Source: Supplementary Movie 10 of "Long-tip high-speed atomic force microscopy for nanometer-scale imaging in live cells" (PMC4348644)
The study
The authors fit a soft AFM cantilever with a very long (about 3 µm), thin carbon tip, so that the cantilever itself does not hit the cell, and use it in tapping mode to film the surface of live mammalian cells and neurons.

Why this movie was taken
It extends the method to dendrites of relatively mature neurons. Hippocampal neurons from newborn rats were grown at low density over glia on a glass stage and filmed at 15 days in vitro (DIV), with no drug or ligand described. The neuron expresses mEGFP, used only to find it by fluorescence; no fluorescence is shown here. This is a single-panel topography image: colour codes surface height, by the usual AFM convention brighter meaning higher. Each frame is scanned line by line. Field 5 × 5 µm, 5 s per frame, about 20 min, clock in seconds at top left; scale bar 1 µm. Playback is ×100.

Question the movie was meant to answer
Can this method follow the shape of a live dendrite and any protrusions from it over seconds to minutes, and what, if anything, changes?

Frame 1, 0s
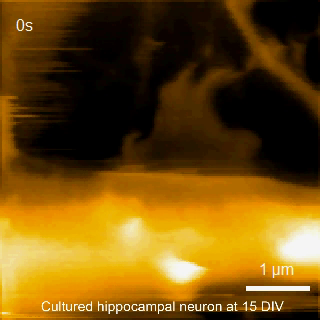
The dendrite of a hippocampal neuron lies across the lower part of the field as the tallest structure, a shaft about 2 µm wide. In dendrites generally, microtubules and neurofilaments support the shaft, while actin beneath the membrane builds the protrusions: Arp2/3-branched networks push out flat sheets, and dendritic filopodia hold a mix of branched and straight filaments rather than the tight bundles of conventional filopodia (PMC9998662, PMC13590087). At 15 DIV, many filopodia are giving way to spines, but the membrane can still be remodelled over seconds to minutes as polymerisation competes with retrograde flow and adhesion.

Here the shaft carries several high, rounded mounds, which could be short spines seen from above, contacting boutons, or organelles lifting the membrane; height alone cannot decide. From its flank spreads a much lower sheet, reaching about 1.7 µm over the substrate and splitting at its far edge into finger-like tips, one curving toward a thin neurite that crosses nearby. This shape suggests a lamellipodium-like protrusion with filopodial ends, though it could belong to another cell, such as glia. The thin neurite, roughly 0.3 µm wide, is probably an axon or fine dendritic branch.

With no stimulus described, the movie tests spontaneous remodelling. One frame cannot show whether the sheet is advancing, retracting or stable; streaks beside it at the field's edge probably reflect poor tip tracking.

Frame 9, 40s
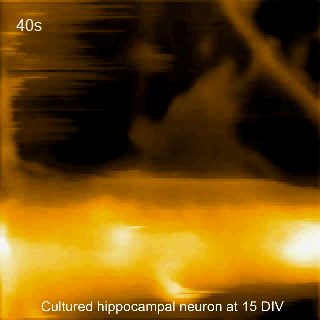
The low sheet beside the dendrite is remodelling within seconds while the shaft and thin neurite hold their outlines, so this is local membrane dynamics rather than drift. Its finger-like tips merge into a broader edge by about 15 s. The curved tip seems to meet the neurite from about 5 to 20 s, then the link parts by 25 s, leaving the sheet with one pointed apex and a short stub on the neurite: a brief contact that did not hold. The apex ends about 0.4 µm nearer the neurite, a new lobe bulges from the flank facing away from the neurite from about 20 s, and the lobe near the base on the neurite side first juts out, then flattens back into the dendrite's margin. Protrusion in one place with withdrawal in another fits lamellipodial actin, probably Arp2/3-driven growth beside regions where retrograde flow or weak adhesion wins.

On the shaft, the mound near the far margin shrinks to a narrow, curved ridge, mostly after 25 s. A bending spine, a moving organelle or displacement by the tip could each explain this.

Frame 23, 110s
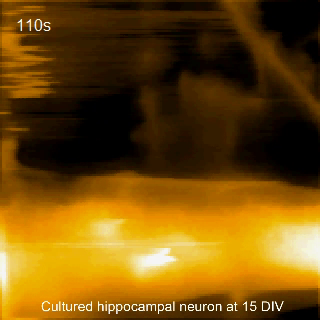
The low sheet now rebuilds its edge while the neurite stays put. Its apex reaches the neurite again by about 65 s and broadens into a rounded front by 75–85 s. By 110 s that front has pulled back into two corners, the nearer still close to the neurite's stub, and the neurite-facing flank has withdrawn at its base. The lobe that appeared on the opposite flank keeps growing: it curls outward at 65 s and draws out into a finger by 85 s, advancing about 0.65 µm since 40 s, roughly 0.9 µm/min, until it ends just short of a small raised spot on the substrate. It then thins as low membrane fills the gap beside it. Probably actin polymerisation lengthened the finger and a branched network then webbed the gap. A tiny hook on the dendrite's near margin, visible at 65–75 s, is gone by 85 s.

On the shaft, the curved ridge shortens, then the peak there shifts about 0.5 µm toward the midline, mostly after 85 s. A flexible spine folding over fits, but the scanning tip could have pushed it, or an organelle beneath could have moved.

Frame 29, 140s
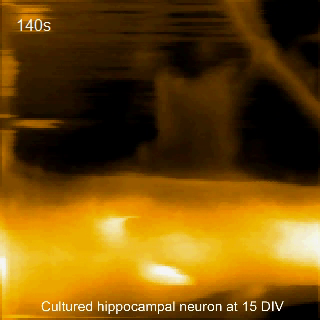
The low sheet is consolidating: the separate finger along its outer flank is absorbed into the body. The gap between them closes from the base toward the tips, mostly by 130 s. The finger also sits about 0.25 µm closer to the sheet, and the mid-sheet narrows from roughly 1.6 to 1.25 µm. So the gap closed partly by the finger drawing inward, not by webbing alone. The resulting concave front between two raised corners suggests stiffer actin ribs, probably bundled, with membrane under tension between them.

Toward the neurite, the sheet's corner and the stub join in a curved strand at 115–120 s, which thins from about 125 s. A new corner then grows close beside the neurite by 140 s. Contact keeps being lost and re-approached, with no sign of a stable adhesion.

On the shaft, the migrating peak returns about 0.25 µm toward the far margin, after a tall spur appears beside it at 120 s only. This reversal favours a flexible, tethered protrusion, perhaps deflected by the tip, over one-way transport.

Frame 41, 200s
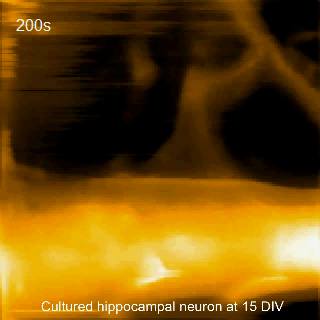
The low sheet is collapsing into a narrow stalk that stays tied to the neurite, so the contact that kept failing now holds. Its corner joins the neurite by about 150 s, faintly until about 170 s, and the link persists through 200 s as a strand about 1 µm long. It outlasts every earlier contact, though height cannot show adhesion molecules or a synapse.

Meanwhile both flanks draw inward, mostly by 180 s. The mid-sheet narrows from about 1.2 to 0.6 µm, and the outer corner shifts about 0.4 µm toward the neurite. The smoothly concave sides and flared base suggest membrane and cortical tension between two anchored ends, probably as branched actin disassembles. The neurite does not visibly bend, so it is probably well anchored or only weakly pulled.

On the shaft, the tall mound nearest the protrusion, present since 0 s, collapses between 150 and 165 s and has not returned by 200 s; it may have withdrawn, folded flat or been displaced by the tip. The wandering peak beyond it fades by 180 s. The ridge near the far margin almost disappears at 190 s and returns in a new shape by 200 s, again favouring a flexible protrusion. A lobe on that margin grows from about 150 s, then broadens along the shaft.

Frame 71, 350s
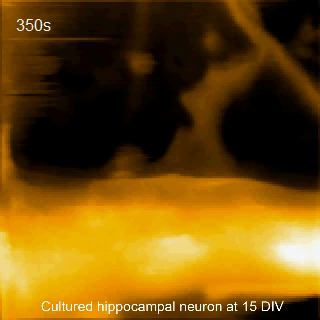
The bridge to the neurite is now the lasting feature: it stays attached through 350 s, while membrane along its free flank keeps remodelling. The outer corner rounds off by 225 s, a point juts out by 275 s, the flank smooths again by 300 s, then a ledge near the base and a new point leave a notched edge by 350 s. The waist narrows from about 0.6 to 0.45 µm, yet the link is thin at 325 s and broader at 350 s. The bridge is therefore probably an actin-supported strand under tension, with short-lived protrusions along its side, rather than a passively thinning tether. Height cannot say how its filaments are arranged.

Beside its base, the dendrite pushes out a low, rounded bud, small at 280–300 s and about 0.5 µm wide by 350 s. This is probably a fresh patch of branched actin, and too young to call a spine.

On the shaft, the flickering ridge shrinks and is gone by 275 s without returning, while the central mound persists. Retraction, folding flat or tip displacement could each explain the loss.

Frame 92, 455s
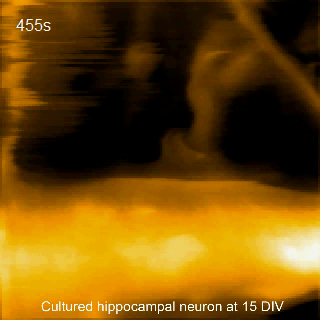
The bridge becomes a platform for new protrusions while still holding the neurite. The point on its free flank grows into an arm, advancing about 0.8 µm from 370 to 420 s, roughly 0.9 µm/min, until it reaches a small isolated spot on the substrate. By 440 s it has let go and pulled back toward the bridge, so this looks like another brief, failed contact, probably actin polymerisation briefly outpacing retrograde flow without firm adhesion.

Membrane then spreads between the arm's remnant and the neurite, giving a broader upper end by 455 s. Its raised, curved crest suggests a ruffle or fold, probably built by branched actin. The stalk swells to about 0.65 µm at 385 s, then slims again, supporting active remodelling over passive thinning.

At the base, a raised-edged flap appears by 370 s and settles into a lobe. The dendrite's neighbouring bud flattens from 370 s and is gone by 400 s: a transient protrusion, not an emerging spine. The shaft's central mound persists.

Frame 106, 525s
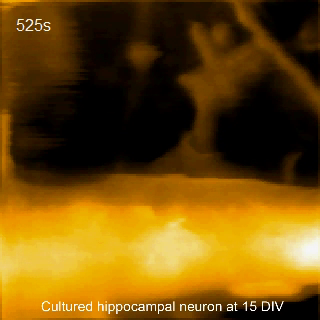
The bridge's broad upper end is resolving from a sheet into separate fingers, while its arm to the neurite still holds. The fold flattens after 465 s and membrane clears between the arm and the free edge. A raised knob left there by 480 s narrows into a finger by 500 s, and by 525 s this is straight, about 0.7 µm long and 0.2 µm wide. The rounded bump that shows beside it by 515 s sits where a small spot has lain on the substrate since early in the movie, so the withdrawing membrane has probably uncovered it rather than made it. The free flank sharpens into a lateral point. Probably branched actin is being lost, leaving filopodium-like processes as the web withdraws; in other cultured neurons, Arp2/3 inhibition likewise reduces flared dendritic protrusions to thin ones (PMC9998662). At the base, the lobe flattens and merges into a triangular web against the stalk.

Further along the same margin, the dendrite starts a new curved protrusion, barely visible at 500 s and about 0.45 µm long by 525 s, roughly 1 µm/min, consistent with actin-driven filopodial growth. The earlier hook vanished quickly, so its persistence is uncertain.

The central mound becomes more compact and gains a small spur, and a narrow ledge spreads along the far margin; height cannot identify either.

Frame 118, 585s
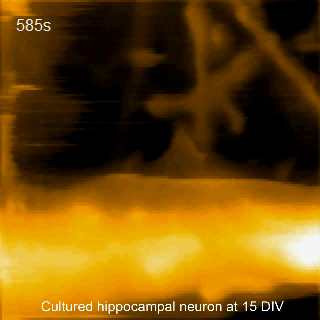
The bridge's upper end has finished changing from a sheet into a hub of four radiating arms, as membrane clears between them. The lateral point grows about 0.65 µm by 565 s, roughly 1 µm/min, then pauses and withdraws slightly with a blunter tip by 585 s. The straight finger curls over the neighbouring substrate spot at 545–555 s, then straightens and runs out of the field. A new arm starts as a blunt corner on the opposite flank at about 535 s, is distinct by 555 s and swings toward the dendrite, while the arm to the neurite slims but still reaches it. The hub itself shifts toward the shaft. Probably the remaining actin strands take up the load as the branched web withdraws, and tension and turnover reposition them.

The dendrite's curved protrusion lengthens to about 0.7 µm by 565 s, then loses about half by 575 s: another transient filopodium-like process, retracting faster than it grew. A small bud also rises from the margin beside the stalk's base from about 545 s.

On the shaft, the mound's spur vanishes by 555 s and the mound flattens; the far-margin ledge withdraws as a small bulge forms nearby.

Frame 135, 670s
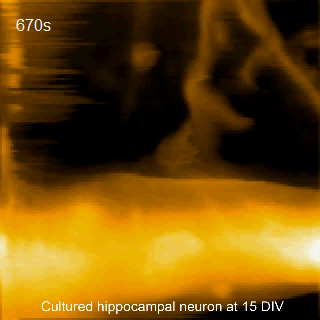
The bridge loses its neurite anchor. Its arm to the neurite is ragged at 600 s, thin by 615 s and parted by 630 s, about 8 min after it formed. The neurite keeps a curved remnant roughly 0.6 µm long, still there at 670 s, so the strand failed along its length while its attachment to the neurite held. As the link parts, the neurite steps about 0.02 µm away from the dendrite, after some 5 min of holding nearly still, then creeps outward by a similar distance by 670 s; the hub bows slightly away from the neurite. The strand was therefore probably carrying a modest tension, and actin turnover may have weakened it.

The arm pointing away from the hub's free flank had already folded in toward the base by 600 s and was gone by 615 s, disappearing faster than it grew. The small bud beside the stalk enlarges until about 610 s, then merges with the base web. That web rises into a ragged-edged lobe, probably a ruffling flap that may include membrane from both. The hub thus simplifies into a bent stalk continuing into the long finger, with one broad-based arm that lengthens modestly.

The dendrite's small filopodium-like process vanishes by 600 s. On the shaft, the central mound rounds up but persists.

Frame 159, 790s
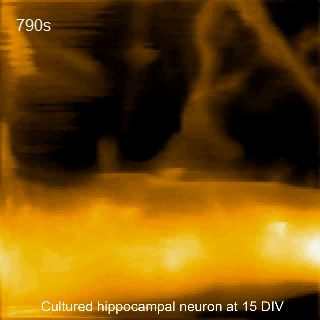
The stalk remodels from a forked hub into a cone rooted in the dendrite. Its remaining arm swings toward the shaft by 690 s and folds into the body by 710 s, widening the stalk into a column that tapers by 750 s. A blunt lobe spreads from the base by 790 s. Probably the arm's actin collapsed and branched actin reorganised its membrane. The ragged base flap shrinks to a small raised fold on the dendrite's margin.

The neurite's remnant straightens and by 745 s is a thick end on a faint thread. From about 760 s its free end meets the stalk, and by 790 s the strand lies on the stalk while its neurite end has faded; whether the stalk captured it or regrew an arm is unclear. The neurite meanwhile drifts about 0.05 µm farther from the dendrite.

The dendrite extends a new process after 750 s, reaching about 0.6 µm by 790 s, roughly 1 µm/min and consistent with filopodial growth. At the field's edge, a low sheet spreads with a rounded front, so the streaks I blamed on tracking probably included real, soft membrane.

On the shaft, the central mound grows a spur from about 690 s that is gone by 750 s, then shrinks, while the tall mound farther along gains a sharp peak by 770 s.

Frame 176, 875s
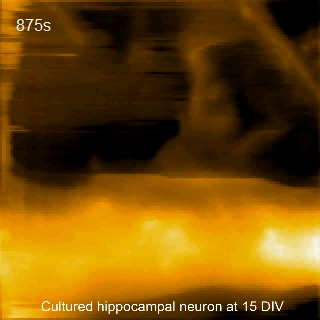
The stalk shifts from thin processes back toward sheets. Its long finger buckles, and its end draws into view by 820 s. Low membrane then spans from its upper end to the neurite by 860 s; either side could have supplied it. The strand beside the stalk fades by 845 s, and that flank swells into a lobe, perhaps absorbing it.

The low sheet at the field's edge keeps a ragged front that wavers by about half a micrometre until 870 s. At 875 s alone, streaks reach about 1 µm farther, to the stalk's flank. A step that large within one 5 s scan is too fast to read as lamellar growth; loose membrane carried by the tip, or poor tracking, is more likely. Its cell of origin is unknown.

The dendrite's new process, steady until 830 s, has mostly retracted by 845 s. On the stalk's other side, the margin puts out a separate process from about 800 s, which leans over into a curved arm and reaches about 0.9 µm by 875 s, its root merging with the base web. The central mound spreads along the shaft, then compacts with a spur toward the protruding margin.

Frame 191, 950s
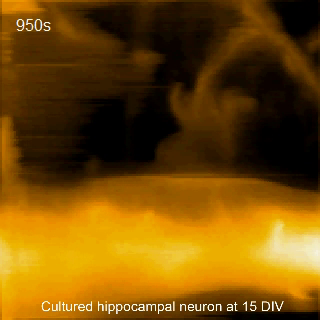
The stalk re-establishes a narrow bridge to the neurite. The weblike span between them holds until about 910 s, then clears from one side by 925 s, leaving a curved arm about 1.3 µm long by 950 s. As in the first bridge, a sheet has condensed into a strand, probably by loss of branched actin, under light tension. The neurite moves about 0.05 µm farther from the dendrite over the same period, so it is not visibly drawn in and may be stretching the bridge itself.

The sheet at the field's edge loses its far reach by 880 s, within one scan. Its front stays back until about 915 s, then spreads again by roughly 1 µm by 940 s, still streaky. Retreat that abrupt is too fast for actin turnover alone, so the sheet is probably poorly adherent and partly moved by the tip. A thin, low thread running from the isolated spot toward the dendrite may be a retraction fibre.

The stalk's free flank sprouts a hook, about 0.5 µm by 950 s. Its opposite arm holds until 940 s, then shortens and curls. On the shaft, the central mound's spur fades by 940 s.

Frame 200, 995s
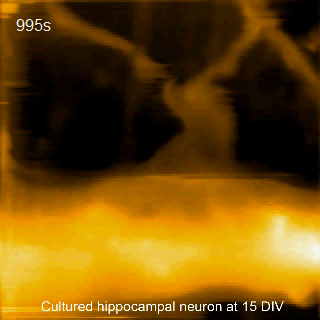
The stalk gathers its membrane into a thicker column as its neurite bridge pulls taut. Its curled side arm folds back into the body by 960–970 s, and by 980 s that flank is a continuous bulging edge. Over the same seconds the curved bridge straightens and its neurite junction sharpens, fitting a rise in tension. Actomyosin contraction or membrane pull within the stalk could do this, but so could the neurite, which keeps its course while lying nearly 0.3 µm farther from the dendrite than at 0 s.

The low sheet stays spread until 975 s, then its upper part vanishes over more than 1 µm within one scan, by 980 s, leaving only a margin at the field's edge by 995 s. That speed again argues for loose membrane, partly moved by the tip. Its departure leaves a clear, narrow strand running to the "isolated spot", so the spot is probably this process's end or an adhesion site. The strand resists removal, suggesting internal actin support.

The stalk's hook nearly meets this strand at 965–970 s, shortens by 980 s, and is close again by 995 s; contact is unproven. The shaft's central mound persists.

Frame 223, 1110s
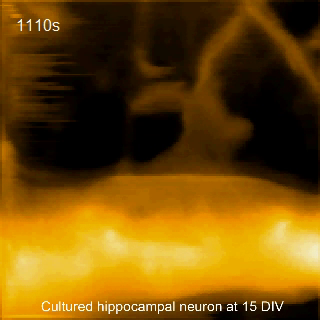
The stalk gains and loses one partner while reshaping its hold on the neurite. Its hook joins the low strand's tip by 1000 s, but the strand's outer length separates by 1045–1050 s and withdraws to the field's edge by 1070 s. The stalk keeps a broad arm, which by 1090 s has parted from a small curved remnant held on a faint thread. The contact therefore outlasted the strand itself, as when the first bridge broke. This weakens my inference that the strand had a durable actin core.

The stalk's top grows a blunt nub by 1035 s that narrows into a finger by 1070 s, beside the neurite bridge. By 1080 s they form one kinked strand, probably by zippering or fusing, and its junction shifts about 0.35 µm along the neurite. On the opposite flank, a bulge at 1050 s moves baseward at about 0.5 µm/min and becomes a knob by 1110 s, fitting retrograde flow or a travelling zone of actin assembly.

On the shaft, the central mound persists, with a distinct peak toward the protruding margin.

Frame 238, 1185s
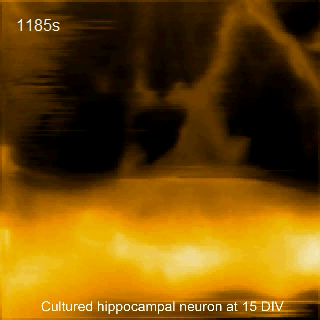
The stalk briefly regains its lost partner, then separates from it again, while its grip on the neurite holds. The broad arm and curved remnant close their gap by 1150 s and form one span at 1160–1170 s. By 1185 s this has pinched to a very narrow link or gap: the arm is shorter and the remnant's end sits about 0.4 µm nearer the dendrite. Membrane may have been drawn out or exchanged, but height cannot show fusion, and tip drag could contribute.

On the opposite flank, the knob travels about 0.5 µm baseward by 1150 s, roughly 0.7 µm/min, flattening into the flared base; this fits continued retrograde flow. A small foot there becomes an upturned point by 1185 s. The neurite bridge loses its kink by 1150 s, then bows slightly, suggesting modest, fluctuating tension.

The dendrite's margin raises a spike after 1150 s, about 0.4 µm long by 1185 s, probably new actin growth. On the shaft, the central mound persists and gathers into a rounded peak, while the spur on its neighbour fades.

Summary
The system pairs a stable dendritic shaft with a thin, restless protrusion at its flank. In other neurons, microtubules support such shafts while actin assembly, retrograde flow and adhesion remodel the edge; that division probably applies here. At 0 s the protrusion was a broad, fingered sheet. By 200 s it had narrowed to a stalk, joined from about 150 s to a neighbouring neurite. The upper end spread into a platform by 455 s, then resolved into four arms by 585 s, probably as branched actin was lost. The bridge parted by 630 s, after about 8 min, leaving a remnant on the neurite. The stalk re-formed as a cone by 790 s. Membrane spanned to the neurite again by 860 s, condensing into a second bridge that held to 1185 s, while contact with another strand formed and failed. Smaller buds and spikes came and went. The shaft kept its course, but two of its tall mounds were lost, one by 165 s and one by 275 s. The neurite drifted about 0.3 µm away from the dendrite.

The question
The movie answers this partly. The method clearly follows shape over seconds to minutes: 0, 200, 585, 875 and 1185 s show sheet, stalk, four-armed hub, webbed column and bridged cone beside a persistent shaft. Fingers often grew at about 1 µm/min and sometimes withdrew faster. Remodelling without added stimulus is therefore visible, but its cause is not. The authors call the protrusion spine-like; it never settles into a stable head and neck, and it meets the shaft at a sharp height step, so it could emerge from beneath and belong to another cell. Nor can height identify actin or synapses. The shaft's flickering peaks and the streaky sheet, whose front jumped by about 1 µm or more within single scans, may include tip-driven movement. The study's 9 and 13 DIV movies show similar fingers and sheets under the same kind of tip, so they do not isolate its effect.

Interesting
First, the stalk kept nearly the same root while its arms turned over. This could mark a local actin-nucleating or adhesive site. I am confident of the persistence, not the cause; sparse membrane labelling with Arp2/3 and actin imaging, plus Arp2/3 inhibition, would test origin and mechanism.

Second, the first bridge failed along its length while a remnant stayed on the neurite for about 2 min before thinning to a thread. The neurite had held nearly still for some 5 min, stepped about 0.02 µm outward as the link parted, then resumed its slow drift. The bridge may have restrained it under modest tension. I am moderately confident of the step, less of the cause, since it is one event and the earlier drift continued partly while the bridge was attached. Live labelling of actin and N-cadherin, with laser cutting of bridges, would test adhesion and tension.

Third, a bulge travelled baseward along the stalk at roughly 0.5–0.7 µm/min (1050–1150 s), then flattened into the base. It could ride retrograde flow or be a wave of assembly. My confidence is low, from one event; actin speckle imaging, myosin II inhibition and repeat scans at different tip forces would separate flow, waves and tip drag.

